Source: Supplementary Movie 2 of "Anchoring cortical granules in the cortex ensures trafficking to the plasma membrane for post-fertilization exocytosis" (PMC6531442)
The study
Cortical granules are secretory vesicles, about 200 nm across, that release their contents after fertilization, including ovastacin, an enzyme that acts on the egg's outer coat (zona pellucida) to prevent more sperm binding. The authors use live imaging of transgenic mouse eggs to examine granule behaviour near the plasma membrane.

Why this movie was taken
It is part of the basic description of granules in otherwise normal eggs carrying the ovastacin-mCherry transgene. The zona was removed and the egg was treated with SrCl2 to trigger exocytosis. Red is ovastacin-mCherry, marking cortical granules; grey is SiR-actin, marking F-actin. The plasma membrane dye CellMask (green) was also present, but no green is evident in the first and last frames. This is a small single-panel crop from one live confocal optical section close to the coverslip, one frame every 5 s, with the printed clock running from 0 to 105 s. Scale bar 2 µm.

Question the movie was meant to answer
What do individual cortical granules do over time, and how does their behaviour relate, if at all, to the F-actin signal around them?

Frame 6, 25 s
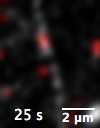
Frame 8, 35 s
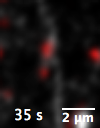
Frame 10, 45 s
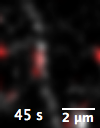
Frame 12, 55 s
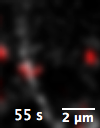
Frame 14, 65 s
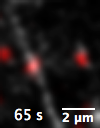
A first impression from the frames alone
Cargo goes one way along the strand, then about 1 µm back along the same strand. Seen: from 25 to 60 s the on-strand granule, later merged into the pair, moves about 1.7 µm down the strand. The brightest granule and the faint lower-left granule move only about 0.2-0.4 µm the same way. From 70 to 90 s the pair goes back up about 0.9-1 µm while the left and brightest granules shift less. The notes treat the two legs separately; together they are a two-way trip on one strand. Inference: the strand may contain filaments of mixed polarity, opposing forces may act, or the strand may slide lengthwise in both directions. A single motor on a uniformly polarised bundle would not reverse without help. The return speed, about 0.09 µm/s, also looks slow for an unloaded processive myosin (general knowledge). Spot identity between 45 and 65 s is uncertain.

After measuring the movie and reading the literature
Egg granules go out and back with actin
In one event in one mouse egg, secretory granules on an actin strand moved about 1.8 µm one way and then about 0.9 µm back, but the strand also swung and bent, so it is untested whether the granules reversed along the strand or the strand carried them.

First, what could not be tested: no mark on the strand could be followed at 5 s per frame, and polarity, motors and depth are not visible. The cause of the motion is therefore open.

What is seen is one event in one movie. A granule on a cortical actin strand, joined at about 45 s by a fainter one, goes 1.8 µm down between 25 and 60 s and 0.9 µm back, almost all between 75 and 85 s. Neighbours move less than 0.4 µm over those intervals, so rigid drift is not the answer. The first reader's distances hold; the return is briefer than stated, and at 45-60 s two spots are mixed.

The strand is not a fixed track. The granule also goes about 1 µm sideways with it on the way out. Before 35 s the tracked neighbours move the same way by different amounts, like a deforming network. At 70-75 s strand and pair jump 0.9 µm sideways together, and the strand then becomes bent at the pair, from about 1° to 40°. The brightest granule, not on this strand, makes its own excursion of over 1 µm each way, and an upper-left granule in Movie 1 does likewise. Two-way motion is thus not special to riding this strand.

Some measurements go against simple carriage. Only about 6° of bend is added during the return. Over the same 10 s the arc above the pair shortens by 0.8-1.0 µm and the arc below lengthens by 0.9 µm, well above tracing scatter. So bending alone fails: either the granules moved along the strand or the strand slid lengthwise with them. Neighbours are still during the return, and the right-edge patch and bright granule rise mainly afterwards.

I lean to carriage by a sliding, deforming strand (about 0.5), with two-way motor transport next (about 0.27). The return speed, 0.09 µm/s, is no argument against a motor while the track moves.

Movie 1's strand-captured granule goes one way; Movie 6 gives 1 unverified case in 433 tracks. There is no verified repeat.

Fig. 1c prints the time points in which the down-and-up course is visible, but the text says only that the granule moved along actin. Earlier work found granules at actin nodes and actin-generated random-direction motion in mouse oocytes. What is left is a single well-imaged example. Faster volumetric imaging with sparse actin labelling, with and without myosin inhibitors, would decide.

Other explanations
1. Two-way motor transport on a mixed-polarity bundle or tug-of-war (about 0.27). For: return mostly along the contour, arc change well above tracing scatter, neighbours still. Against: strand not stationary, no polarity or motor data, and the strand-captured granule in Movie 1 goes one way. 
2. Mixture: transport on one leg, mainly 40-55 s when neighbours are still, and carriage on the other (about 0.15). Against: the faint granule merging near y 70 biases the late outward centroid. 
3. Identity switch, strand replacement or out-of-plane motion around 45-60 s or 70-75 s (about 0.08). Against: summed red roughly conserved. 
4. Rigid drift: rejected as sole cause.

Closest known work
Nearest opened: PMC5187413 (passages): mouse oocyte cortical granules move along actin, sit at actin nodes, and show actin-generated random-direction movement on top of Brownian motion, reduced by cytochalasin D. Left as new: one granule pair followed out and back on one visible, bending strand in an activated egg. 
PMC6531442 (source, opened): Movie 1 granule pulled by retracting actin, one way. 
PMC5461480 (passages): myosin Va cargo tug-of-war at actin crossings in vitro; a possible mechanism. 
PMC6125338 (abstract only): myosin II affects vesicle fluctuations in fibroblasts.

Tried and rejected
My earlier emphasis on bending as the cause of the return: repeat tracing showed only about 6° gained during it. Strand beads as fiducials: best matches mostly within the unrelated-frame range. Grey block matching: inconsistent. First automatic contour trace strayed, replaced by guided traces. Automatic out-and-back counts: identity switches in Movies 1 and 2, so the '3 of 4' in Movie 1 is not used; detections listed instead. Right-edge patch: confounded by the scale bar below y 108.

